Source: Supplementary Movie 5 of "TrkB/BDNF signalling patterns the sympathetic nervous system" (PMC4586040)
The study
The authors film living slices of chick embryo trunk to study how sympathetic ganglia reach their permanent position. Primary sympathetic ganglia (PSG) first form near the dorsal aorta and later relocate dorsally. Preganglionic neurons (PGN) have cell bodies in the ventral neural tube and axons in the ventral root (VR) and splanchnic nerve (SN).

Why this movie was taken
It is part of the basic description of the unmanipulated tissue, on the preganglionic side. It opens with a drawn transverse schematic (PGN green, PSG red; DRG, dorsal root ganglion). The time-lapse is one greyscale confocal fluorescence channel. Cells were labelled by electroporating a fluorescent-protein plasmid into the neural tube; which cells are labelled here is not stated, but preganglionic axons are the subject. The matching figure is about HH stage 27-28. General methods: about 150 µm transverse slices, one image every 5 min, usually for 12-16 h; this movie's duration is not stated. The live frame shown has no clock, scale bar or structure labels.

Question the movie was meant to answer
How do the labelled processes behave over time, and what, if any, is their relation to the primary sympathetic ganglion?

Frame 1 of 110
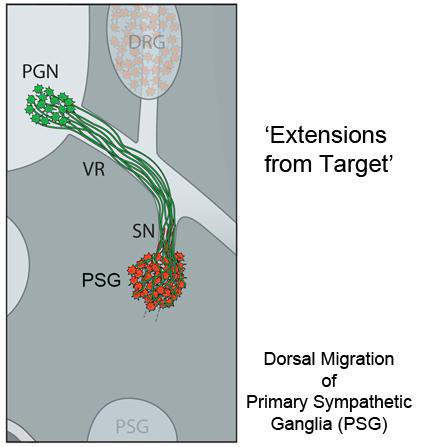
The system is the two-neuron sympathetic pathway of the chick trunk while it is being wired. Preganglionic neurons in the ventral neural tube send axons out through the ventral root, past the DRG, and down the splanchnic nerve to the sympathetic ganglion. In the mature circuit these axons release acetylcholine onto ganglion neurons, which relay the signal to the organs. The ganglion cells come from neural crest that first gathers near the dorsal aorta, and the ganglion later relocates dorsally, toward the incoming nerve.

This frame is only a drawing, so no living cell has yet been seen to act. It places a faded PSG ventrally, presumably the earlier site, and a solid PSG higher up, with preganglionic axons running into it and threading among its cells. The authors caption a companion movie of ganglion protrusions reaching the ventral root "Extensions to Target". The "Target" here is therefore most likely the root and its preganglionic neurons, and "Extensions from Target" announces axons growing out to the ganglion. A few short processes in the ganglion's colour also lie in the splanchnic nerve.

The live recording can test whether labelled processes grow, retract or pause, and whether they contact the ganglion. Neural-tube electroporation can label preganglionic neurons or, if done early and dorsally, neural crest derivatives. With one channel, a process in the nerve could therefore be an axon growing ventrally or a ganglion-cell extension reaching dorsally; tracing it to its cell body would decide.

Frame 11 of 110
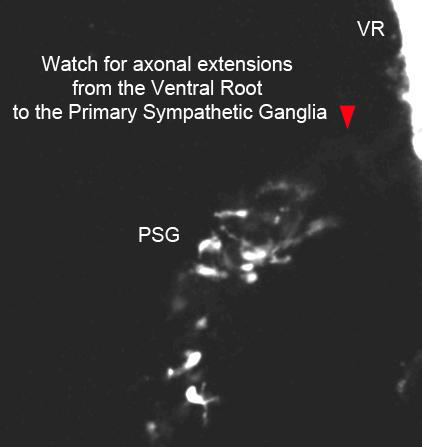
The living ganglion now appears as a loose cluster of labelled cells that has not yet compacted. Some cells are rounded and others are elongated with short processes, and a sparse string of similar cells trails away on the side opposite the ventral root, probably ventrally toward the earlier site. Compact, body-like shapes this far from the neural tube suggest that electroporation also marked neural crest-derived ganglion cells, though short axon segments crossing the optical plane could look similar.

The ventral root is packed with labelled fibres, probably motor and preganglionic axons, and is too bright to resolve singly. Between root and ganglion, where the arrowhead points, there is only a faint haze and no distinct axon bridge. One slender process at the ganglion's near edge points toward the root and widens distally; it could be a ganglion-cell extension, a migrating cell or an arriving axon.

The caption predicts growth from root to ganglion, but this first live view shows no movement yet.

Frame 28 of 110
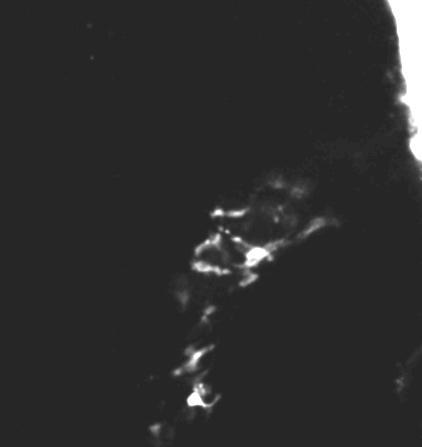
The labelled cells of the ganglion are actively reshaping while largely keeping their places, but this interval contains only one new view. The captioned picture stays frozen until the recording starts here, and that still is the later of the two states by a single frame, about 5 minutes at the usual rate. The changes therefore have to be read from this frame toward the still, not the other way round.

Read in that order, a thin arc at the ganglion's far edge, which with its neighbour curves around a dark space, perhaps unlabelled ganglion cells, gathers into a compact body. In the trailing string, one cell gives up a process pointing toward the ganglion, while the branched cell below trades a curled process for a downward one. Such rapid turnover fits actin-driven exploration of neighbours and matrix, though drift through the optical plane could mimic part of it.

The slender process facing the ventral root seems here to run back to a bright body within the cluster. That favours a ganglion-cell extension or an elongated migrating cell, but an axon overlying that body remains possible. Its tip is in nearly the same place in both views. No distinct labelled axon yet crosses the gap from the root, so the predicted outgrowth is not visible.

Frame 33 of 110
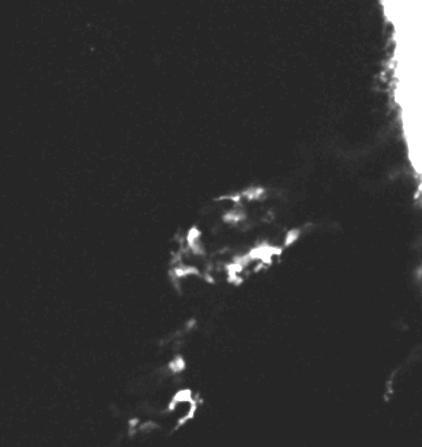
The labelled ganglion cells are pulling in and rebuilding processes quickly, within about 25 minutes if each frame is one 5-minute interval. The slender element facing the ventral root has shortened: its swollen part moves back toward the cluster and condenses into a compact body, leaving a faint thread toward the root. This goes beyond the drift shared by the whole slice and weakens my earlier link to the brighter neighbour; a separate migrating cell, or a retracting growth cone, now fits at least as well. Beside it, a forked process briefly reaches rootward, then withdraws.

In the trailing string, the two-ended cell rounds up, while the one below lengthens its process into a hook, probably through local actomyosin contraction and actin-driven protrusion. Labelled cells increasingly outline an oval with a dim core, perhaps holding unlabelled ganglion cells.

A faint curved band spans the gap to the root, possibly dim or out-of-focus axons, but no growing tip is resolved. Exploration is evident; net extension or stable contact is not.

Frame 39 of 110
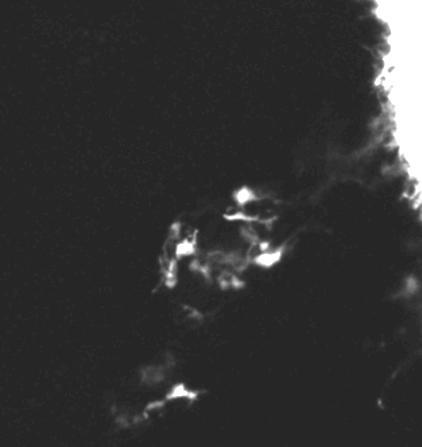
Fibres at the ventral root are becoming the more interesting actors: the dim band leaving the root strengthens steadily and resolves into at least two strands. By the end, a thin thread arches across most of the gap toward the ganglion's near edge. This fits preganglionic axons extending or adding fibres along a shared path, but I see no growth cone, and a slow focus shift could reveal existing axons.

On the ganglion side, the compact body facing the root slides back and becomes continuous with its bright neighbour while a fine thread still points rootward. That revives the link I weakened last time; probably one cell is pulling its soma inward and keeping its process, though two touching cells could look alike. Above it, the arc-shaped cell rounds up and a straight, forked process lengthens rootward.

In the trailing string, the hooked cell opens out and contracts into a body with two opposed processes. Stable contact with the root fibres is still unproven.

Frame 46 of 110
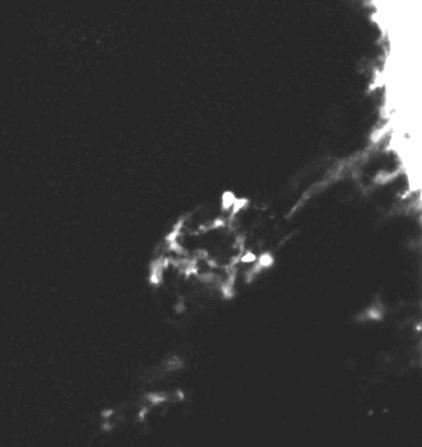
Fibres from the ventral root now form a distinct bundle running toward the ganglion, narrowing to one tapered strand that ends just short of its near edge. This strengthens the case for preganglionic axons extending and fasciculating, perhaps along the faint thread seen earlier. Because that thread already spanned most of the gap and the root fibres sharpened together, refocusing or slice drift may account for part of the apparent advance.

The ganglion cell facing the root draws in and rounds up, while its rootward thread thins and almost parts from the body. A second bright body beside it is now clearly separate, so the earlier continuity was probably two touching cells. The thread runs alongside the axon tip without meeting it.

Nearby, the straight cell withdraws its forked rootward process, leaving beads, and sends a beaded process toward the ganglion's far side. Labelled cells now almost ring the dim core, through local rearrangement rather than clear dorsal movement. Axon–ganglion contact remains unproven.

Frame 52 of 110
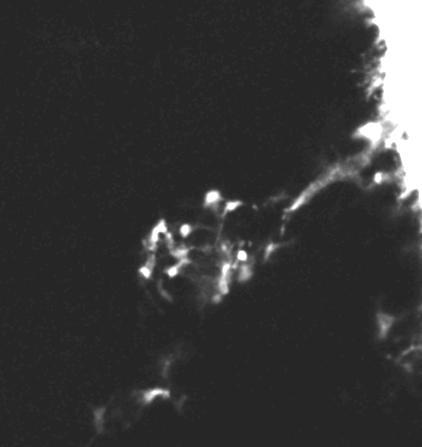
The gap between root and ganglion is now being bridged from both sides. The preganglionic bundle brightens and looks more solid, but its thick part does not advance. Its tip briefly shows a small swelling, then sends out a fine process that becomes beaded and bends toward the ganglion. This fits one or a few pioneer axons probing ahead of a stalled bundle, although beading can also mean a process is retracting or only partly in focus.

The rounded cell facing the root reverses its earlier withdrawal: its bright body shrinks and moves rootward, separating from its neighbour as a spindle whose fine process points toward the root. The beaded thread ends very close to it, the nearest approach so far, but one optical plane cannot establish contact, let alone a synapse.

Inside the ganglion, fine processes now cross the formerly dim core while several cell bodies round up, suggesting cells are linking across it. The ganglion as a whole shows no clear dorsal shift.

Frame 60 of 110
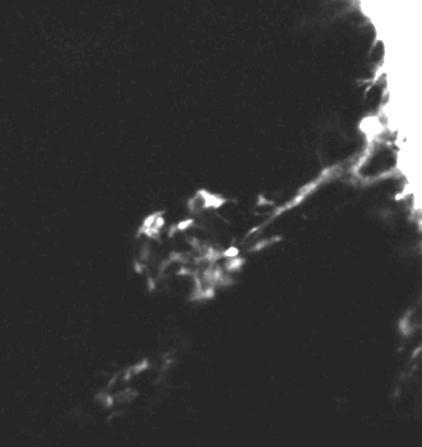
Preganglionic axons have now grown across the gap to the ganglion's near edge. A fine leading process reaches the bright rounded cell there first, then fades and ends slightly short as a split tip. By the end two strands lie close to that cell, and the thicker part of the bundle has advanced behind them. This fits a pioneer that probes, partly withdraws and is followed by other axons, so my "stalled bundle" was only a pause. The bundle's two branches at the ventral root also become distinct, though better focus may account for that.

The spindle-shaped cell stays separate, stretching alongside the axons with its process toward the root, as if using them as a track or sensing a shared cue. From the ganglion's upper edge, another cell briefly extends a thin thread toward the axon tip.

Labelled processes fill more of the ganglion's core, but the ganglion has not clearly moved dorsally. Close apposition is now likely; a synapse cannot be judged here.

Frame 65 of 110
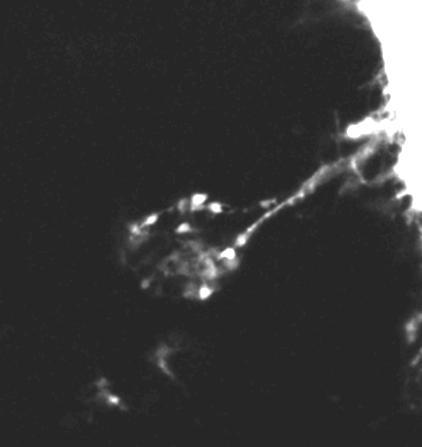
The preganglionic axons now hold a continuous bridge to the ganglion's near edge. Two fine strands draw into one taut strand, probably by zippering together, which ends in a compact swelling almost touching the bright rounded cell. That cell meanwhile puts out fine spikes into the ganglion, then loses them, as if sampling its neighbours.

The spindle-shaped cell withdraws its rootward process within one or two frames and rounds up between axon tip and ganglion. The terminal swelling may therefore be this cell, not a growth cone, and my idea that it was using the axons as a track is weakened.

At the ganglion's upper edge, cells condense into separate bodies, and a thin beaded thread runs from one toward a small element beside the nerve, a possible second contact. Processes in the core blur, through retraction or leaving focus.

At the ventral root, a bright body elongates outward, perhaps a cell emerging. The ganglion still shows no clear dorsal shift, so contact seems to be consolidating before any relocation.

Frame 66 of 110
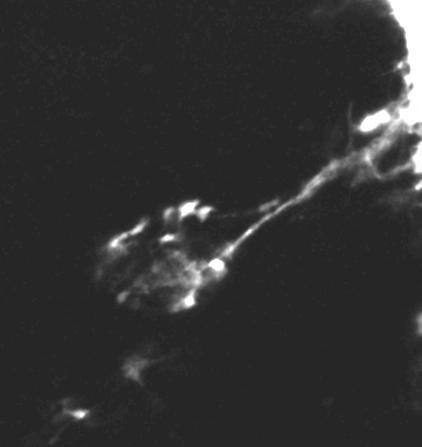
The tissue itself stretches abruptly in this single interval, carrying the preganglionic bridge and the ganglion with it. Nerve, ganglion and trailing cells all take part: lengths grow by about a sixth along the line from root to ganglion and hardly change across it. One shared stretch in one direction is not magnification, nor is it axon growth or active ganglion migration; the slice may have slid, flattened or tilted. Apart from the stretch, ganglion cells keep their shapes and neighbours as well as in ordinary intervals, so a long gap in the recording is unlikely.

The bridge stays continuous and becomes straighter and less beaded, so the axons tolerate the strain. They lengthen by about as much as the surrounding tissue, which fits axons embedded in matrix and carried passively; it does not show that their tips are anchored to ganglion cells. The terminal swelling is drawn out along the strand beside the bright rounded cell, and adhesion to that cell remains unproven. The beaded thread from the ganglion's upper edge also lengthens into a smoother line, as passive stretching would produce whether or not it is attached at both ends.

Far-edge ganglion cells now form an elongated chain, at least partly through the same stretch. The bright body at the root separates from the neural tube but keeps its distance from the root fibres, so outward migration remains unproven.

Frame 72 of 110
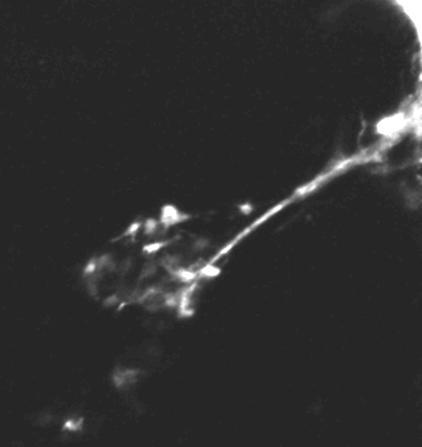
The preganglionic axons appear to be consolidating their bridge and entering the ganglion. The bundle becomes smoother and brighter, and its strand runs past the formerly rounded cell, now a spindle, along the ganglion's near edge to a hooked end. This suggests axons advancing over ganglion cells, though an aligned ganglion-cell process would look the same.

The small element beside the nerve behaves like an exploratory tip. It stretches along the nerve and touches it, then rounds up as its nerve-side thread thins and disappears. Only a faint trace still runs back toward a pointed ganglion cell, so this was a transient contact rather than a stable link. It could be a ganglion-cell extension's tip or a separate small cell.

At the root, the bright body rejoins labelled tissue, weakening the idea of outward migration, while a fine process beside it shortens, then reaches the bundle again.

The root–ganglion distance still grows by roughly a tenth, so the tissue continues to spread; the ganglion is not moving dorsally.

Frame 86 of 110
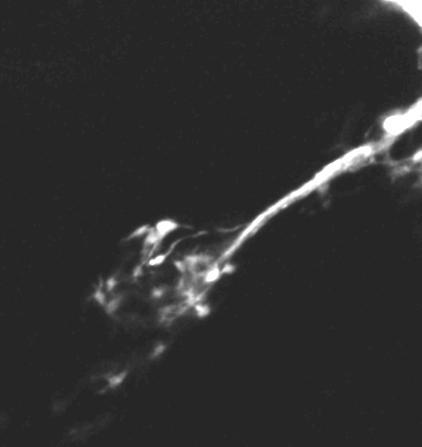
The preganglionic projection is maturing from a slender bridge into a nerve. The bundle becomes thicker, brighter and smoother along most of its length, fitting follower axons fasciculating on the pioneers. Root–ganglion distance barely changes, so tissue spreading has stopped and does not explain the thickening. Distally, the strand loosens into finer processes inside the ganglion's near edge, where they briefly outline a dim, cell-sized space, perhaps an unlabelled ganglion cell. The earlier hook now looks more like a small body beside the axons than their end.

Late in the interval, a spindle-shaped ganglion cell rapidly extends a wavy process toward the nerve, while a thin spur from the bundle reaches toward it. They nearly meet, leaving a small gap or unfocused stretch. This is the best evidence yet for ganglion cells sending extensions to the nerve, although an axon branch growing inward remains possible. The earlier exploratory element merges with or fades beside the nerve.

A trailing cell stretches toward the ganglion, suggesting late recruitment, but the ganglion itself has not shifted dorsally.

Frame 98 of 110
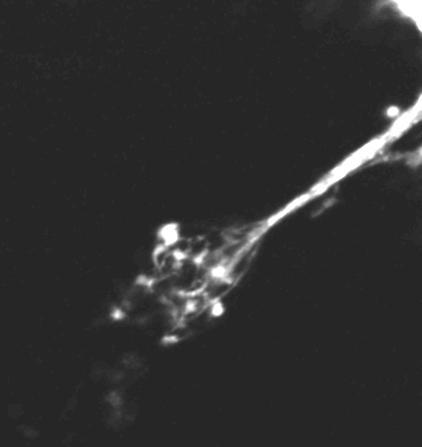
The preganglionic nerve is switching from bundled growth to branching within its target. Its single strand splays into several fine fibres at the ganglion's near edge. The split point moves back toward the root, suggesting that axons unzip as well as extend. Some fibres follow the ganglion's border, while others curve around dim, cell-sized spaces, probably unlabelled ganglion neurons. Known nerves often defasciculate this way at targets, but some fibres here may be ganglion-cell processes. Meanwhile the nerve shaft straightens, probably under tension.

The wavy process that approached the nerve shortens and vanishes early, so that near-contact was exploratory. A thread from the nerve then briefly spans to the upper ganglion cell before breaking up, and that cell rounds into a large sphere. At the root, a bright body pinches off as a ball, possibly a detached or dying cell.

The far-edge cells draw inward, and the nearest trailing element appears to join the ganglion, while others fade. This fits compaction, still without a clear dorsal shift of the whole ganglion.

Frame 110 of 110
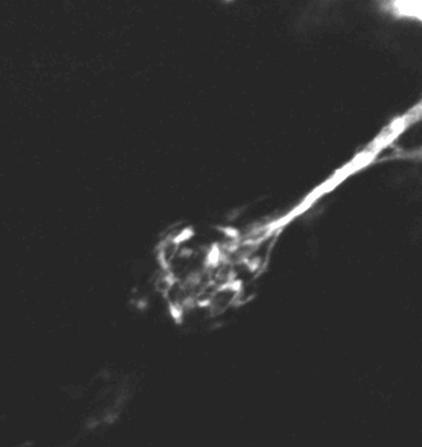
The ganglion is compacting into a rounder cluster at the end of the preganglionic nerve. Its far-edge cells draw inward and its lower body moves up, so the labelled outline changes from clearly elongated to nearly round and loses about a seventh of its area. The nerve's root branch and split point barely shift, so slice drift does not explain this. The labelled mass becomes centred about a tenth nearer the nerve's root branch, while its near edge stays put; that is compaction, not proven dorsal relocation. The faint trailing cells do not follow, and the space between them and the ganglion widens, which argues against a uniform recoil of the tissue.

Preganglionic fibres stay splayed at the near edge, and one fine branch bows around it. Inside, labelled processes and flattened cells form a mesh around dark, cell-sized spaces, probably unlabelled neurons; ganglion-cell or glial-precursor processes could contribute. The large upper sphere elongates into the rim and a neighbouring arc forms, so its rounding was reversible.

The ball beside the root stays apart for most of the interval, then moves onto the nerve within two or three frames and remains there as a bulge. A cell reattaching to the nerve fits this better than cell death. In mouse, Schwann cell precursors travel along motor axons to sympathetic ganglia (PMC11329663); this could be such a cell, but its identity is not labelled.

Overall, axons reached the ganglion and branched there, while ganglion-cell extensions toward the nerve were brief. Synapses remain untested.

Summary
Preganglionic axons connect the neural tube to ganglion cells of probable neural crest origin. The file opens with a title and a captioned still; the recording itself runs from frame 28. At 5 minutes per frame, which is unconfirmed for this movie, it covers about 6.8 h. At frame 33 (0.4 h) the ganglion is a loose ring of labelled cells with short-lived processes, and only a faint band leaves the root. Between frames 39 and 60 (0.9-2.7 h) axons form a bundle and a fine leading strand reaches the ganglion's near edge. Refocusing may exaggerate the early part, but a tip can be followed across the last gap at about frames 50-54, while the root fork stays put. At frame 66 (3.2 h) the tissue stretches by about a sixth along the root–ganglion line and spreads by roughly another tenth by frame 72, yet the bridge stays continuous. By frame 86 (4.8 h) the bundle has thickened, and by frames 98-110 (5.8-6.8 h) its end splays among dark, cell-sized spaces. The ganglion rounds up, and its centre lies about a seventh nearer the root fork than at frame 72, but still farther away than at frame 60. No net dorsal relocation is shown.

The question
Largely answered for the axons. Labelled axons extend from the ventral root, probe, bundle, reach the ganglion (frames 39-60), stay connected (65-86) and branch at and probably within it (98-110). This is what the caption "Extensions from Target" most likely means: the companion movie of protrusions running from ganglion to root is captioned "Extensions to Target", so the target is the root side. Cells in the ganglion also send processes toward the nerve, but these are brief: a spindle-shaped cell near the axon tip (52-60), a thread from the upper edge (60-72) and a wavy process nearly meeting a nerve spur (86). One channel cannot exclude axon branches or migrating cells. Close association is clear; whether ganglion-cell extensions guide axons, whether synapses form, or whether axons drive dorsal migration is not shown.

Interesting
First, the axon bridge survives an abrupt stretch (65-66), becoming longer and straighter. It lengthens about as much as the tissue around it, so the axons were probably carried passively; anchorage to ganglion cells is possible but not shown. Test by cutting the nerve with a laser and measuring recoil at both ends.

Second, the axons bundle in the gap but splay at the ganglion, the split point moving back toward the root by frame 98. The target may loosen axon-axon adhesion as axons encircle unlabelled neurons. Confident in the splaying, unsure of its cause; test with two-colour labelling of axons and ganglion cells while perturbing adhesion molecules such as NCAM or L1.

Third, the ganglion compacts and its centre shifts rootward late, after axons arrive (86-110). The faint trailing cells do not follow, which argues against simple uniform recoil of the slice. Axons might pull on or signal to ganglion cells, or ganglion cells may cohere by themselves. Low confidence in an axonal cause; test by ablating preganglionic neurons or cutting axons before contact and tracking ganglion cells against fixed tissue landmarks.

